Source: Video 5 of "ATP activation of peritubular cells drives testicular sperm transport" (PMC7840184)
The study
The authors examine the flat, smooth muscle-like peritubular cells that line the wall of the seminiferous tubules, and test what extracellular ATP does to them in culture, in isolated tubules and in living mice.

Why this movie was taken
It belongs to the whole-mount calcium experiments. An intact tubule from an adult SMMHC-CreERT2 x Ai95D mouse expresses the calcium indicator GCaMP6f in peritubular cells; the field shows cycle stage group II (high luminal sperm count). Gentle suction through holes in a foil underneath holds the tubule still. A perfusion pencil (apparently the object at left) applies ATP focally (100 µM, 10 s). The movie opens with a greyscale view, then shows GCaMP6f ΔF/F in rainbow colours (blue low, red high calcium). Solid lines outline the tubule; the dashed line appears to mark the stimulation zone, defined beforehand with dye. Imaging was at 1 Hz; replay is labelled 6x. No clock is visible in the supplied frames, and the ATP onset time is not given. Scale bar 250 µm.

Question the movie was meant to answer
Does calcium in the peritubular cells change with focal ATP perfusion, and if so, when and where along the tubule?

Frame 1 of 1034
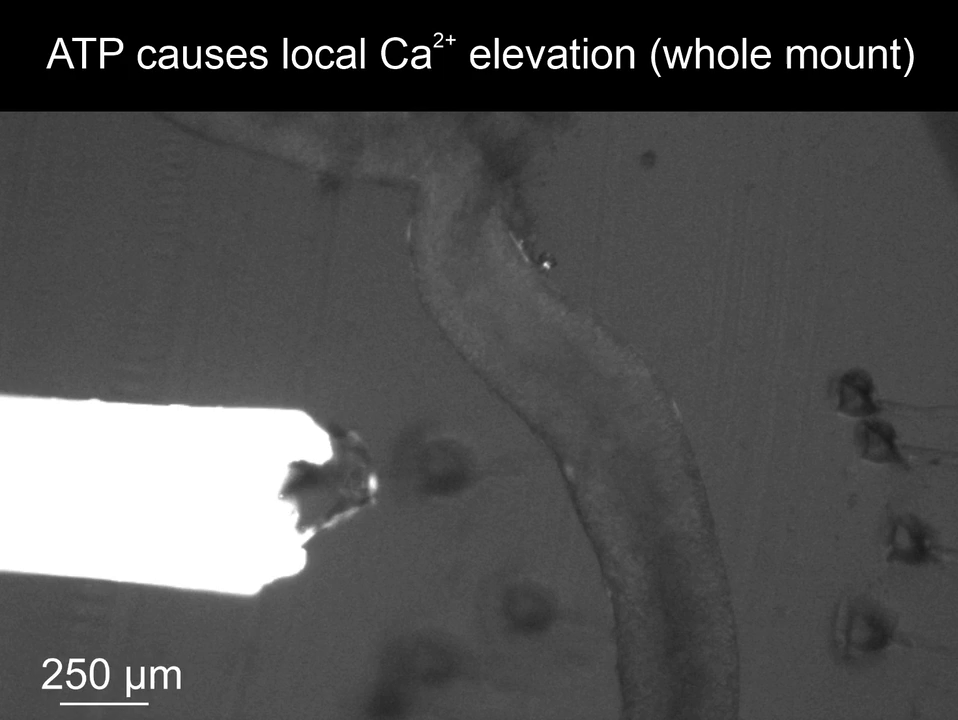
The seminiferous tubule is a sperm-producing tube: germ cells and supporting Sertoli cells form its inner epithelium, and flat, smooth muscle-like peritubular cells wrap around the outside. Sperm released into the lumen cannot yet swim effectively, so they depend on fluid flow and probably on contraction of this wall to reach the rete testis. As in other smooth muscle, a rise in cytosolic calcium should activate myosin through calmodulin and myosin light-chain kinase. ATP could raise calcium by opening P2X channels, which admit it from outside, or through Gq-coupled P2Y receptors, which release it from internal stores. GCaMP6f is restricted to the peritubular cells, so its signal should report the wall rather than the germ cells. The focal ATP pulse will test whether these cells respond, and whether calcium stays local or spreads from cell to cell.

For now the tubule appears to be at rest. Its wall is continuous and smoothly curved, without an obvious constriction, and its fluorescence is dim and fairly even, with no segment near the perfusion pencil standing out. The darker core may be the sperm-rich lumen. A single raw greyscale image cannot establish resting calcium or exclude slow spontaneous activity; that needs the ΔF/F baseline.

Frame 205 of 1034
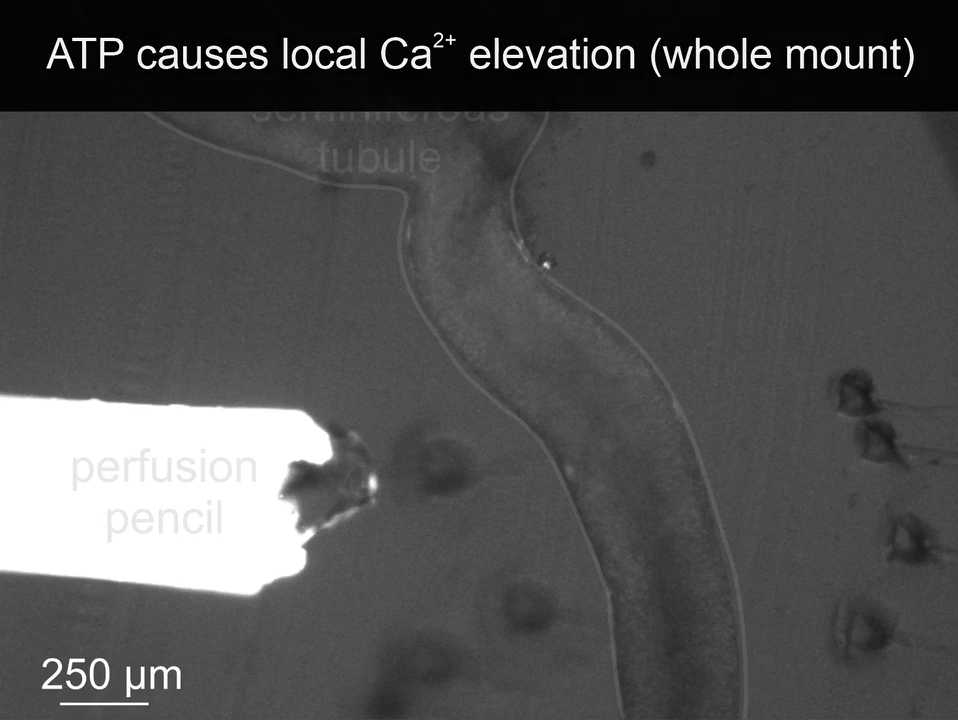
The tubule wall shows no response over this interval: the peritubular cells neither brighten nor narrow the tubule, and its curves, width and darker core stay the same. This does not show that the cells are quiet. The opening may be one greyscale image held while the labels fade in, and slow, low-amplitude calcium changes would be hard to see without ΔF/F scaling in any case.

The labels confirm that the object beside the tubule is the perfusion pencil. Its tip faces the mid-portion of the tubule, so peritubular cells on that flank should meet ATP first and at the highest concentration, while those toward the upper bend should receive less. If the cells respond only to ATP that reaches them directly, calcium should rise mainly in that facing segment. A rise travelling well beyond it would suggest cell-to-cell relay, perhaps through gap junctions or released ATP, although drifting ATP could look similar.

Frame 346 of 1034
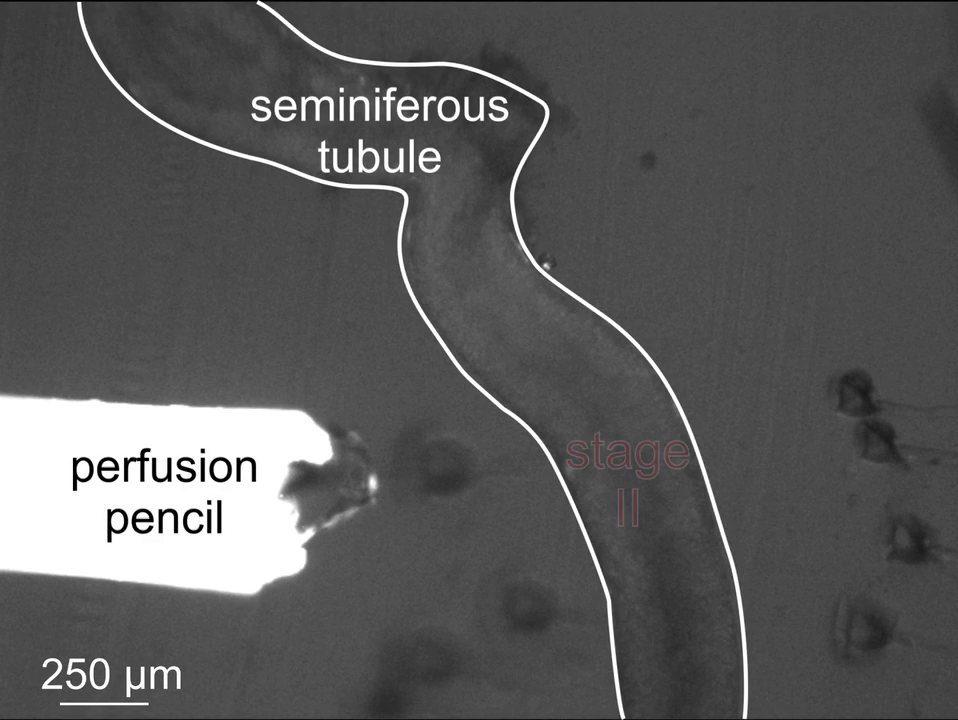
The peritubular cells still show no calcium or contractile response: the tubule wall keeps the same brightness, width and bends throughout. This looks like the same resting view held while labels appear, so it adds no evidence about spontaneous activity or ATP.

The stage label does tell us what this wall encloses. "Stage II" here means the study's stage group II, with a high luminal sperm count, rather than stage II of the classical twelve-stage mouse cycle. In mice, Sertoli cells release mature spermatids around classical stage VIII, so a sperm-rich segment is probably near that release. Peritubular contraction here would have sperm to move, whereas elsewhere along the tubule it might push mainly fluid. The dark core fits a filled lumen but cannot identify sperm. Whether peritubular ATP sensitivity varies with the stage of the epithelium cannot be judged from a single segment.

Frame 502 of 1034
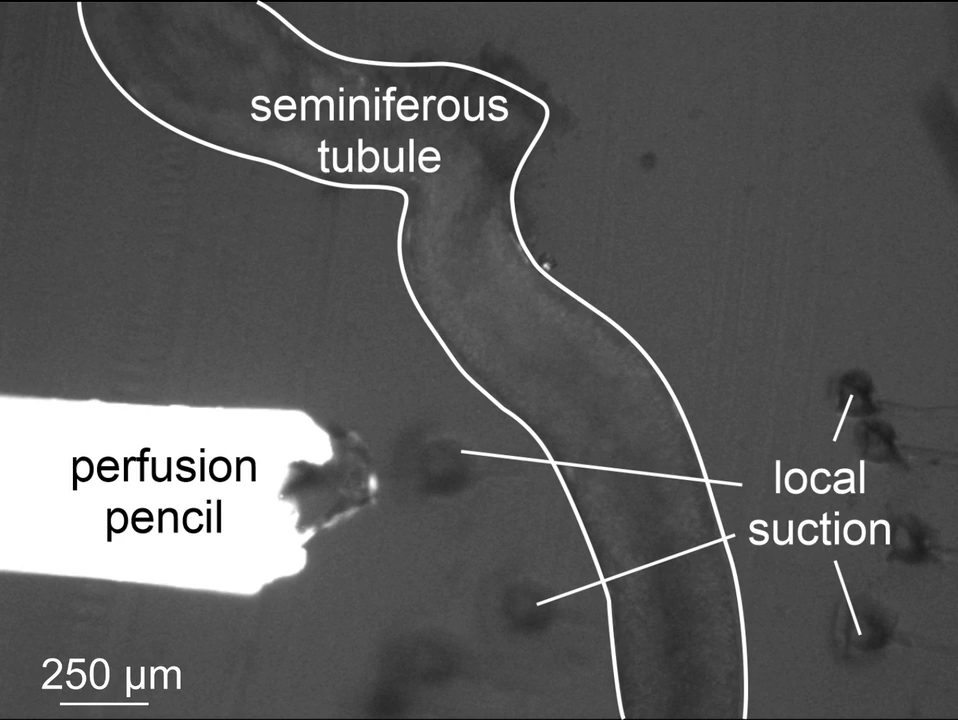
The peritubular cells again show no calcium or contractile response: the tubule wall keeps its brightness, width and bends, as expected if this is still the resting image held for labelling.

The newly marked suction holes flank the tubule on both sides, and they matter for how these cells can respond. Suction anchors the tubule, so the smooth muscle-like cells may build tension while moving the wall very little; a calcium rise without obvious narrowing would therefore not show that contraction failed. Holding the wall still also makes a later ΔF/F change less likely to be tissue sliding through focus. Suction could itself stretch the wall, and in other cell types stretch can open calcium-permeable channels or release ATP, so a quiet baseline will be needed. Fluid drawn down through the holes probably also helps clear ATP, which would limit drift along the tubule, but this image shows no flow.

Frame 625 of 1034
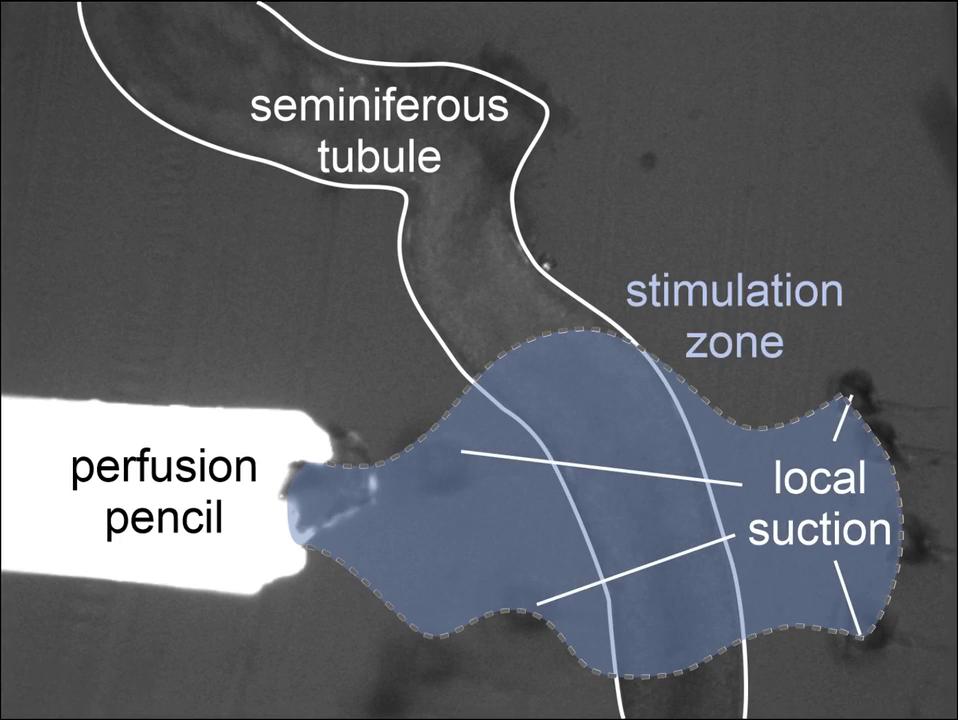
The peritubular cells still show no calcium or contractile response: the wall keeps its width and bends, and the tint across it is the drawn stimulation zone, not GCaMP6f signal or arriving ATP.

The map does sharpen the test. About 1 mm of tubule lies inside the zone across its full width, so peritubular cells on both flanks should meet ATP, not only those facing the pencil. The upper bend and a short stretch at the lower end lie outside and serve as unstimulated neighbours within the same tubule. The zone's far edge ends around the suction holes, which supports the idea that suction helps collect the perfusate.

The border is where dye was seen, not a sharp limit for ATP. In other cells, P2Y2 and P2X4 receptors respond to low-micromolar ATP, so diluted ATP could activate cells just outside it, although ectonucleotidases would probably shorten its reach. Only a rise well beyond the border would suggest relay.

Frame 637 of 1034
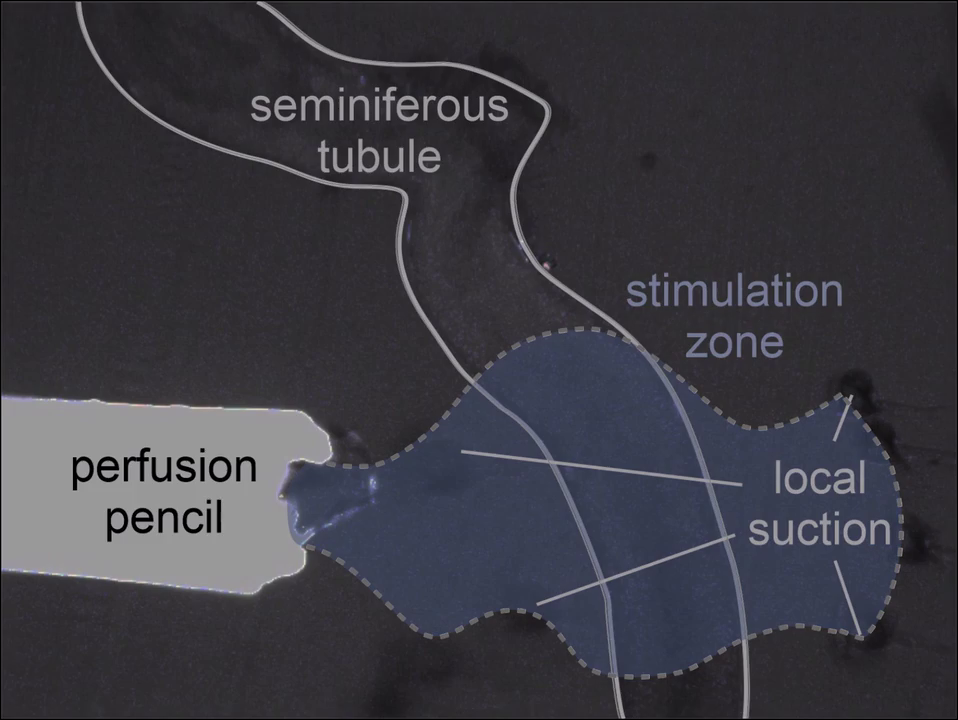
The peritubular cells have not lost calcium here: the tubule, cell-free bath and perfusion pencil all darken together as the greyscale view fades into ΔF/F. The wall keeps its width and bends, and no coherent calcium rise emerges inside or outside the stimulation zone. A few faint specks lie along the tubule's edges above the zone, but similar ones rim the pencil, which has no cells, so slight movement or noise explains them better than calcium events.

From here, dark wall will mean little change from baseline, not absence of calcium. Resting smooth muscle typically holds cytosolic calcium near 100 nM, below GCaMP6f's half-saturation of roughly 400 nM, which leaves room for a large rise. Dividing by each region's baseline also reduces differences in indicator expression between cells, so stimulated and neighbouring segments can be compared more fairly. A quiet baseline still has to be shown over time.

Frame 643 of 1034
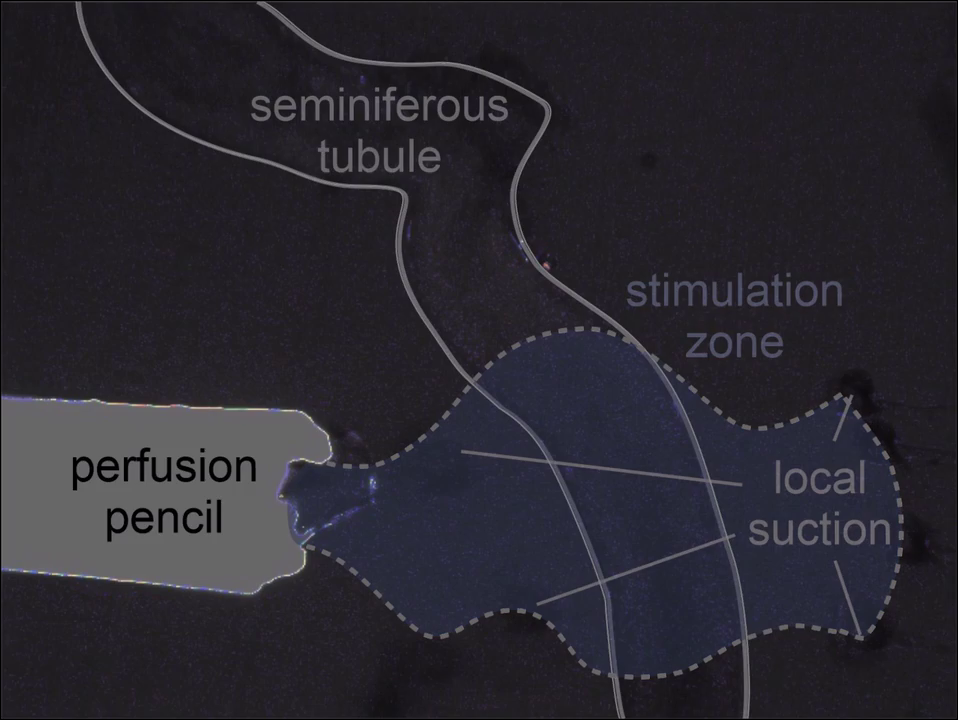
The peritubular cells still show no calcium rise: the wall inside the stimulation zone stays as dark as the unstimulated stretch above it while the scene continues fading from the greyscale view into ΔF/F. The faint speckle is similar over tubule and cell-free bath, so it sets the noise level that a real response must exceed. The few brighter points beside the wall above the zone cannot yet be read as firing cells or as debris, because this appears to be a cross-fade between two held images, in which everything stays in place.

For the same reason the interval adds no seconds of physiology. Smooth muscle cells often produce spontaneous calcium transients many seconds apart, and only a run of changing images could reveal or exclude them. This one image does show that no broad, synchronous calcium rise was under way when it was taken, and nothing yet indicates that ATP has reached the cells.

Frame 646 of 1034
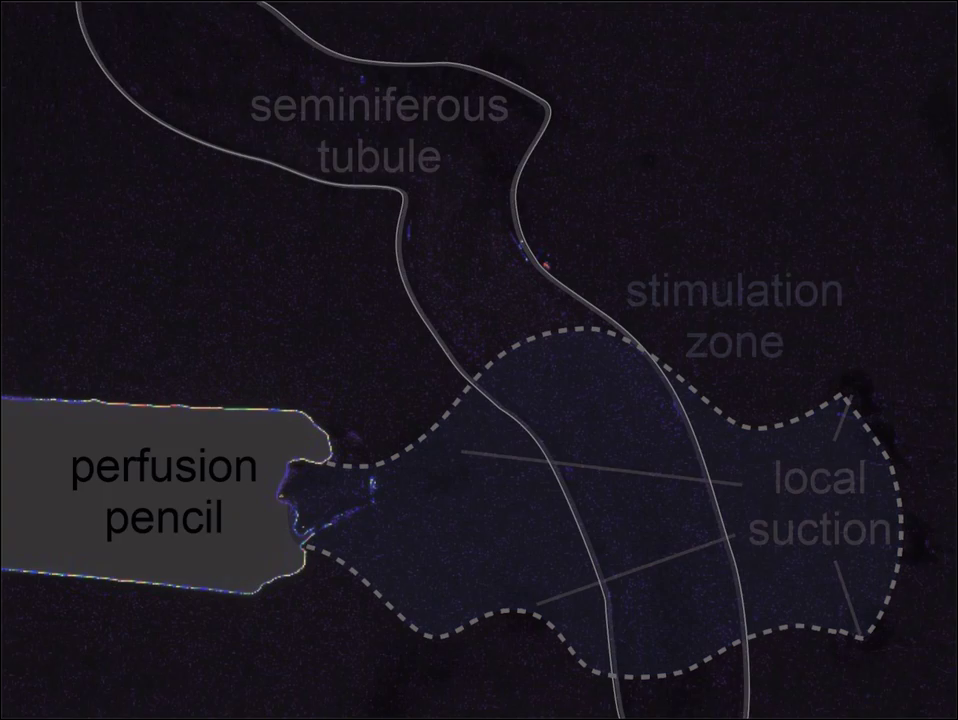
The peritubular cells remain without a detectable calcium rise. The greyscale view and its labels are still fading into ΔF/F, and the dimming of the pencil and bath alongside the wall carries no calcium information; nor can the fading wall report contraction. With the display brightened, fine speckle may be slightly denser over the tubule than over the bath, but it forms no patches and does not favour the stimulation zone once the drawn tint is discounted.

Cell size helps judge this. Mouse peritubular cells are broad, flat plates, typically tens of micrometres across, and cytosolic GCaMP6f should light much of a cell during a global calcium rise. Smooth muscle transients also usually last seconds, so at 1 Hz many should appear in more than one image once the recording runs. Isolated specks fit noise better, although subcellular or weak events could be missed. Nothing here shows ATP reaching the wall.

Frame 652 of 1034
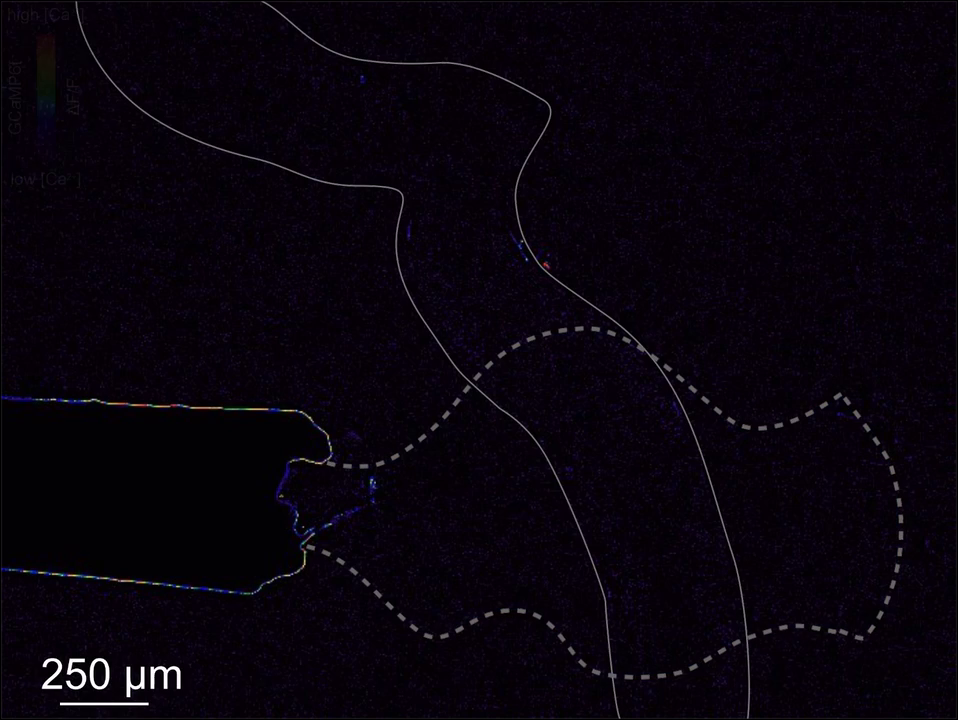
The peritubular cells appear to be at rest, with no detectable calcium rise. With the greyscale view and zone tint gone, the wall is about as dark inside the stimulation zone as in the unstimulated bend above, and the tubule has no bright patch the size of a cell. In smooth muscle, SERCA and plasma-membrane calcium pumps hold cytosolic calcium low while keeping the internal stores filled. If these cells do the same, they are primed for either P2Y-driven release or P2X-driven entry.

The fine speckle keeps the same pattern, so this is probably one ΔF/F image held while the colour scale fades in, and no seconds of quiet baseline have yet been shown. Nothing here marks the arrival of ATP.

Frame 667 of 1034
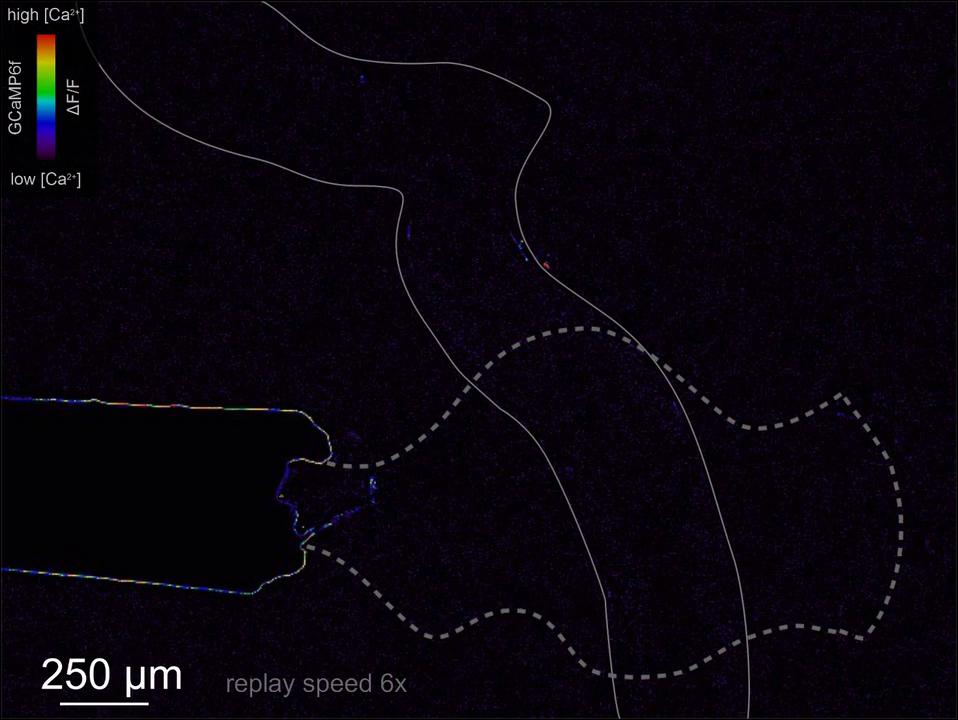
The peritubular cells show no calcium rise over this interval. The tubule wall stays at the low end of the ΔF/F scale inside and outside the stimulation zone, and even the fine speckle keeps its pattern while the colour scale and replay label finish appearing. This is still one held image, so it adds no seconds of quiet baseline and cannot show whether ATP has been applied. With the wall outlined by drawn lines, it cannot report contraction either.

The completed scale carries no numbers, so it can rank responses between segments but cannot give calcium concentrations. Timing will have limits too. In other cells, P2X channels open within milliseconds of binding ATP, while Gq-coupled P2Y receptors typically release stored calcium within about a second or a few. At 1 Hz, and with ATP taking time to reach the wall, response latency alone is unlikely to separate the two routes. A spread along the wall lasting several seconds should be resolvable.

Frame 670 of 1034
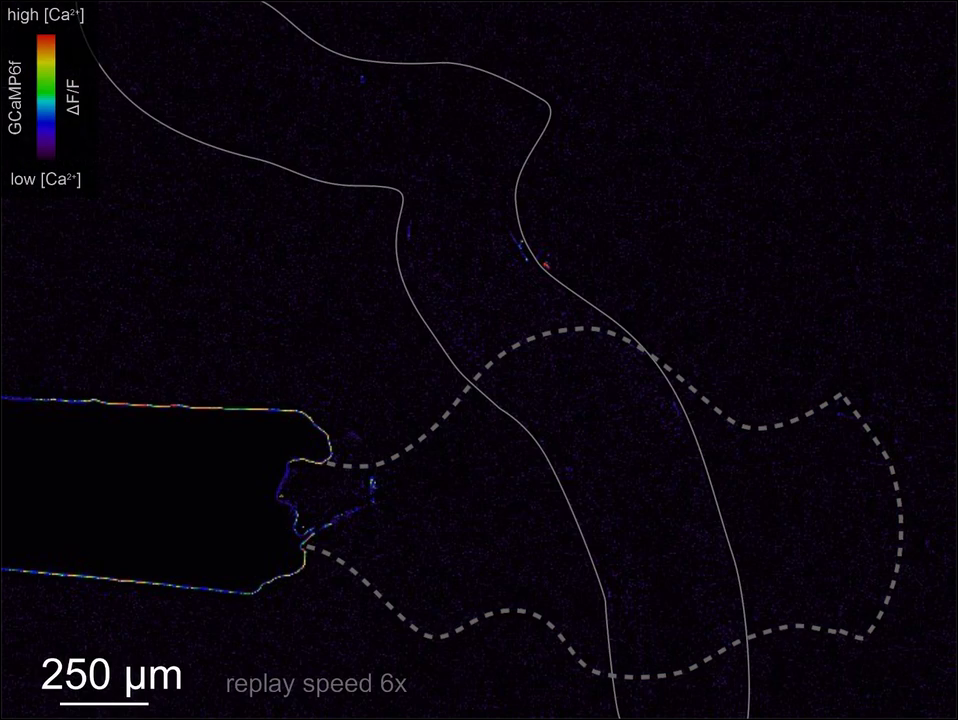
The peritubular cells did not visibly change: the wall inside the stimulation zone remains as low on the ΔF/F scale as the bend above it. The isolated bright points by the wall above the zone are unchanged, and even the cell-free pencil rim keeps the same pattern. This is probably still the held image, so it adds no real baseline and cannot show whether ATP has been applied.

The absence of a rise therefore says nothing about whether these cells can sense ATP. If the receptors are present and ATP arrives, the first sign should be cell-sized patches of wall inside the zone rising well above the speckle, unlike these single points.

